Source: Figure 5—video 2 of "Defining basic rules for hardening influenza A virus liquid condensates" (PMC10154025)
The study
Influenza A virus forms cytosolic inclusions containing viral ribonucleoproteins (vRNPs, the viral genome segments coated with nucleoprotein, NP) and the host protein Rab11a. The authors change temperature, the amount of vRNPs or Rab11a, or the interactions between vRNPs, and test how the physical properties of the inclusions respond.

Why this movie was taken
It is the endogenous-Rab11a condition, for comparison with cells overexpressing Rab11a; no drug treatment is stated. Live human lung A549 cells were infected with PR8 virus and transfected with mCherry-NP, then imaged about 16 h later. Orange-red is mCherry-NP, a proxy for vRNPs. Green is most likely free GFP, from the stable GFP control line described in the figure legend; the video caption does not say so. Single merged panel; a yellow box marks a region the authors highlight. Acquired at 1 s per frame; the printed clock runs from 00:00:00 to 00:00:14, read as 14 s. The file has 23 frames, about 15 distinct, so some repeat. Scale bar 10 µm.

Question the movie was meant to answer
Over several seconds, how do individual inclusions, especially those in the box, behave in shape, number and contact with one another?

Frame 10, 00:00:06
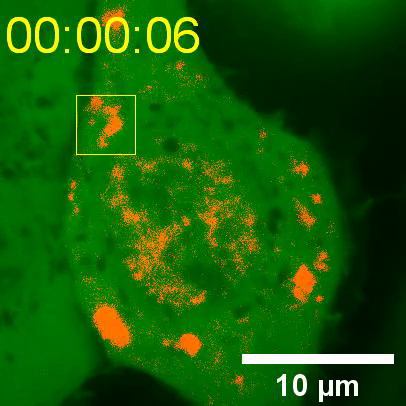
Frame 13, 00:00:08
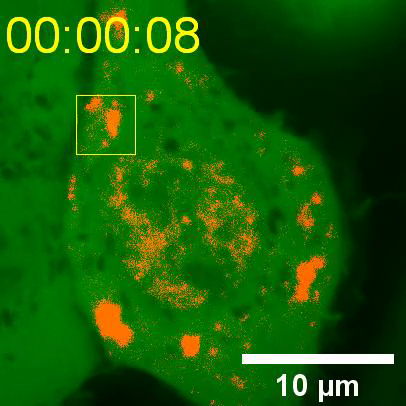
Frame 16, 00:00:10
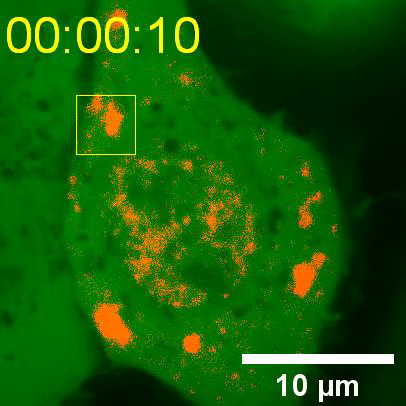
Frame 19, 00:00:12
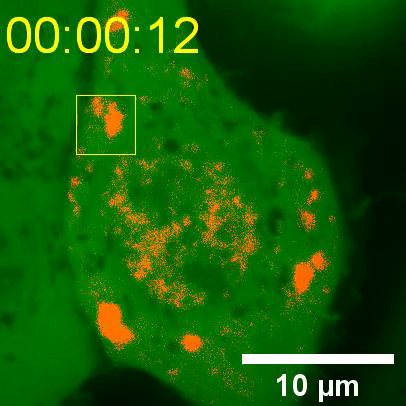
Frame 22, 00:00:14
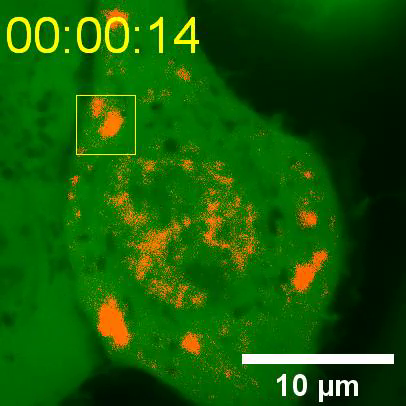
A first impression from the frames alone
A joined pair keeps its neck and a shared axis for at least six seconds, and the larger body stretches along that axis as contact forms. Seen: the larger inclusion is broad and squarish at 4-5 s, then long and narrow at 7-8 s, just as the neighbour becomes continuous with its upper end. The pair stays joined to 14 s, when the neighbour is a tapered arm pointing toward the cell edge. The neck thins and thickens but never fills in. Established: two simple liquid drops in open contact widen their neck under surface tension. Other inclusions here change outline within a second, so a lasting neck is unexpected. Inference: both bodies may sit on one microtubule or membrane track and be pulled along it. Alternatively, the neck may be a docking contact with vesicle membrane between the two, so their contents never open to each other. Overlap at different depths is a simpler alternative.

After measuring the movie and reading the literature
Touching influenza inclusions keep a waist for seconds
In one cell, two influenza virus inclusions touch on and off and then stay joined by a narrow waist for the last seven seconds of the movie, much as another pair in the same study did before it merged into one round body.

What cannot be tested comes first: this movie is one plane, with clipped orange and no membrane or microtubule label. It cannot show whether the two bodies share contents, lie at different depths, or ride one track. The claim below is about one pair in one cell.

A large inclusion near the right edge has a small companion at its upper right. After removing repeated frames, 15 time points remain. From 7 to 14 s the two are joined in 8 of 8 time points under all six segmentation settings; at 2 and 6 s they are clearly apart. So the lasting neck is real. It is not their first touch: a thin bridge is also present at 3 s and weakly at 0 s.

The rest of the observation is weaker. The larger body's aspect ratio was already 1.66 at 6 s while unconnected, peaked at 7-9 s, and fell to 1.45-1.75 while the neck persisted. Its long axis is on average 24 degrees off the line joining the pair, and within 15 degrees in only 1 of 8 joined frames; that is still below the 45 degrees expected at random, so loose alignment is not excluded.

A lasting neck is not unusual for these inclusions. In the study's fusion example, re-measured on the whole pair, a waist forms at 24 s, the bodies are apart at 30 s, rejoin at 31 s, and are round at 37-38 s. In its fission example a pair stays joined for 7 time points and then parts. One pair in a nocodazole-treated cell also touches and parts, though tracking there has gaps. That makes 3 of 5 movies opened. The paper reports a mean fusion time of 5.8 s with single events near 13 and 20 s.

Some measurements go the other way. Most fusions in Fig 6K finish within about 7 s, so this pair is slow. Its neck does not grow between 8 and 14 s. The fusion and fission examples come from Rab11a-overexpressing cells, where exchange is slower, so they are not matched controls.

Best reading: reversible contact or unfinished fusion, stopped by the end of the clip. Fusion, division and rounding are known, as is frequent touch-and-part of smaller foci, and the ER is a known support for such events. What remains new is only the undescribed on-off contact and the neck that does not grow, in one pair.

Figures opened: 5, 6 and 8. This pair is outside the Fig 5A crop. The captions of videos 3 and 4 appear swapped, and this movie's caption says fission where Fig 5A marks fusion.

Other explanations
(1) Docking without opening, with vesicle or ER membrane between the bodies: about 0.15. For: no neck growth 8-14 s, earlier contacts broke. Against: the same on-off waist in video 4 ended in full merging. No mixing test possible here. 
(2) Overlap at different depths: about 0.1. For: single plane, neighbour changes shape every second. Against: joining coincides with centre distance falling from 1.87 to 1.55 um. Not excluded. 
(3) Both bodies pulled along one track, as the cause of neck and stretch: about 0.05. For: mean offset 24 deg is below random; stretch starts around contact; nocodazole is reported to reduce fusion/fission greatly. Against: AR falls while still joined; waist and touch-and-part also occur in one nocodazole pair. No microtubule label, so not testable. 
(4) Display clipping alone: it can thicken the neck, but the same display shows clear gaps at 2 and 6 s.

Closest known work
Nearest: PMC10154025, the source (opened in passages): same inclusions; fusion, fission and fusion times. Left over: the neck that shows no growth from 8 to 14 s and the on-off contact before it are not described. 
PMC6456594 (opened in passages): influenza inclusions fuse, divide, deform and become round again; nocodazole greatly reduces these events. No neck timing. 
PMC3946384 (opened in passages): tracked foci mostly meet and separate (transient in 69% of trajectories MDCK, 88% A549; fusion 9% and 16%). Same touch-and-part idea, but diffraction-limited foci at 2 s intervals. 
PMC10695400 (opened in passages): ER supports fusion, division and sliding; inclusions contain vesicles; endosomes hop on and off microtubules. Candidate tethers, no neck measure. 
PMC4792379 (opened in passages): NP-mCherry labelling; nothing on merging found. 
PMC11788481, PMC8514506 (not opened; listing only): arrested or viscoelastic condensate fusion.

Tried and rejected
Eight repeated frames removed. First core-by-opening segmentation was threshold dependent; replaced by watershed and a neck-width profile. Watershed at 8 s misassigns the neighbour, so AR 2.41 is not relied on. My first video 4 measurement used a box that cut off the upper body; re-measured on the whole pair, which changed the result: contact is interrupted at 30 s and rounding finishes at 37-38 s, not 34-36 s. The earlier claim of 4 of 5 movies is cut to 3 of 5 because the video 1 arm is not a joining pair; its arm area rises only in the last ten or so distinct frames. 'Shared axis rejected' is softened to 'mostly not confirmed', since the offset is below random. Fission is as compatible with the end state as fusion, because the clip stops at 14 s.

